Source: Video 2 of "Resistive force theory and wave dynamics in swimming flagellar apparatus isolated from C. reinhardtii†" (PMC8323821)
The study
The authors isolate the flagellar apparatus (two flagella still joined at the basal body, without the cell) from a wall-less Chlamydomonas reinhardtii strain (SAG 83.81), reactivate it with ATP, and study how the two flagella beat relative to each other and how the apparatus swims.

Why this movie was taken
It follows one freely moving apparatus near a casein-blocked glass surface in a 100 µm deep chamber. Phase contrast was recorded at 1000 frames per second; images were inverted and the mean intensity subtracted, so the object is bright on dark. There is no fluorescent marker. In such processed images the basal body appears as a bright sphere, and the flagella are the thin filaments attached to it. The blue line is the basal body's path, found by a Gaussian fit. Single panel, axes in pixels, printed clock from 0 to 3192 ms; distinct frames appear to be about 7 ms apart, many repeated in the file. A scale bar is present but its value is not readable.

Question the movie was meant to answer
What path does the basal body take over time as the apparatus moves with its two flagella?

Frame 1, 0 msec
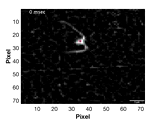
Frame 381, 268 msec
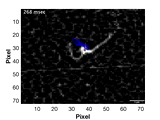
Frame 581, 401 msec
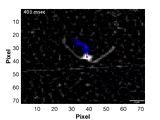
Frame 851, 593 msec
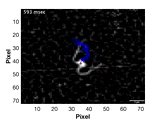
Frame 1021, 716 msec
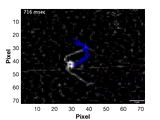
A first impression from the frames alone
The inner flagellum looks about a tenth shorter, which might link its faster beat with the turn toward its side. Rough tracing by eye on the contact sheet gives a shorter visible inner flagellum at 0, 453, 548, 593, 716 and 1825 ms. The two are nearly equal at 179 and 401 ms, so the difference is small and uncertain. In Chlamydomonas, beat frequency is known to depend on flagellar length. A shorter flagellum could plausibly beat faster yet push less fluid per stroke, which would explain both the 38 ms versus 45 ms beats and the persistent turn toward the inner side. This is an alternative to a cis/trans identity difference or unequal static curvature. Projection, defocus and a faint tip could all shorten the apparent length.

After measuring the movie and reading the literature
Inner flagellum's shorter look may be tracing bias
In one pair of algal flagella swimming in circles, the inner, faster one traces about 4–7% shorter than the outer one, but it is also dimmer, and adding back its untraced ends shrinks the gap to 1–2%, so a real length difference is unproven.

What could not be tested comes first: lengths in other apparatuses, focus depth, and any effect of length on frequency. Everything here concerns one apparatus.

The first reader thought the inner flagellum was about a tenth shorter and wondered whether this explains its faster beat and the turn toward its side. The contact sheet stretches the horizontal axis 1.31-fold, so eye tracing depends on orientation. I measured in camera pixels. Video 1 shows the same apparatus with the authors' traces drawn on it. In 389 of 400 decoded frames with both flagella, the outer averages 19.9 px and the inner 18.5; the ratio of medians is 0.945 and the upper-envelope ratio 0.96, with an interval excluding 1. The inner is shorter in 8 of 8 time blocks, but the ratio drifts from 0.83 to 0.99, as no rigid length would.

Two checks point to lost ends. Faint light continues past the inner tip but not the outer, and the inner trace starts further from the basal body. Adding both back leaves a ratio of 0.985-0.994 and equal upper envelopes. In the main movie, raising the detection threshold shortens the inner from 21.0 to 13.6 px but the outer only from 21.5 to 19.3; the inner is dimmer. Against this reading: the tip light is about two grey levels, a tip extension of 1 px or more appears in only 17-28% of inner frames, about half of the correction is base offset, and four paired frames at the lowest threshold still give 0.91. A small true difference, or tilt, is not excluded.

The paper plots this gap without discussing it in the passages I read: its curvature maps end near 8.7 um for flagellum 1 and 7.9 um for flagellum 2, while the results use about 10 um.

The mechanical idea needs more length than is supported. In my idealised resistive force model, higher frequency alone turns the apparatus one way and shortness alone the other, toward the short flagellum. With the measured frequencies, 10% shorter gives 0.23-0.43 turns per second, 5% only 0.04-0.07, and 10% with curvature scaled to length almost nothing. The observed rate is about 0.63. A 15% lower bend amplitude does similar work without a length change, as in the paper's Fig. 8B text.

Frequencies of 22.5 and 26.25 Hz match the reader's 45 and 38 ms. In the second tracked apparatus the faster flagellum is again inner, but cis/trans identity is an equally good account.

Judgement: a real appearance, probably in large part contrast and tracing bias; the causal link cannot be decided here.

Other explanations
(a) A true length difference of at least 5% (about 20%). For: authors' traces, 8 of 8 blocks, and their kymograph axes of about 8.7 vs 7.9 um. Against: threshold dependence and the tip and base corrections.
(b) Out-of-plane tilt foreshortening the inner flagellum (about 20%). For: dimmer, with strong block-to-block variation. Against: no independent depth cue; untested.
(c) Length as the cause of the turn. My simplified resistive force model (equal curvature per um; 22.5 vs 26.25 Hz) gives -0.32 turns/s at V=180 and -0.19 at V=90 when only frequency differs, and the opposite sign when one flagellum is only shorter (+0.79/+0.42 for 10%, +0.42/+0.22 for 5%). In runs that completed a lap, the faster flagellum was outer and the shorter inner. Combined: 10% shorter gives +0.43/+0.23; 5% only +0.07/+0.04; 10% with constant curvature x length -0.01/-0.03. Observed about 0.63 turns/s. So a true gap of about 10% would be needed, and even that falls short. The measured static curvatures (0.285, 0.268) do not reverse the turn either (-0.25/-0.14). Waveforms were idealised, with no measured waveform and only one starting phase, so this is a plausibility test of sign.
(d) Amplitude: lowering the faster flagellum's dynamic curvature by 15% gives +0.24/+0.13 with no length change, the kind of explanation in the paper's Fig. 8B. I did not measure amplitude.
(e) Length sets frequency: untested. One apparatus cannot separate it from cis/trans identity.

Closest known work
PMC8323821 (source, opened): the nearest. Same apparatus, unequal contour axes plotted, frequency mismatch and turning modelled; no comment on length in the passages read. Left as new: only the measurement that the trace-length gap follows brightness and threshold. PMC11098555 (passages opened): cis and trans intrinsic frequencies of about 45 and 65 Hz in intact cells; same theme of frequency difference, but intact cells, and the passages returned did not concern unequal length. PMC3973360 (not opened, abstract only): cis/trans dissimilarity and synchronization in held cells. PMC7616080 (not opened, abstract only): ptx1 antiphase. Three searches returned no paper on a length difference within an isolated flagellar apparatus; that is a limited search.

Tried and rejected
Fixed-threshold green-component counting failed because the trace fragments; replaced by closed masks and geodesic paths. Main-movie ridge tracing gave few paired frames (2-10), so it is used only for threshold dependence. Inner/outer labels in the simulation are unreliable for runs without a full lap: one run (measured static curvatures, V=90) labels B inner although its rotation sign matches the runs where A is inner; rotation sign is used instead. Fig. S5 snapshots were judged unusable for length. Video 15 was not among the movies opened.

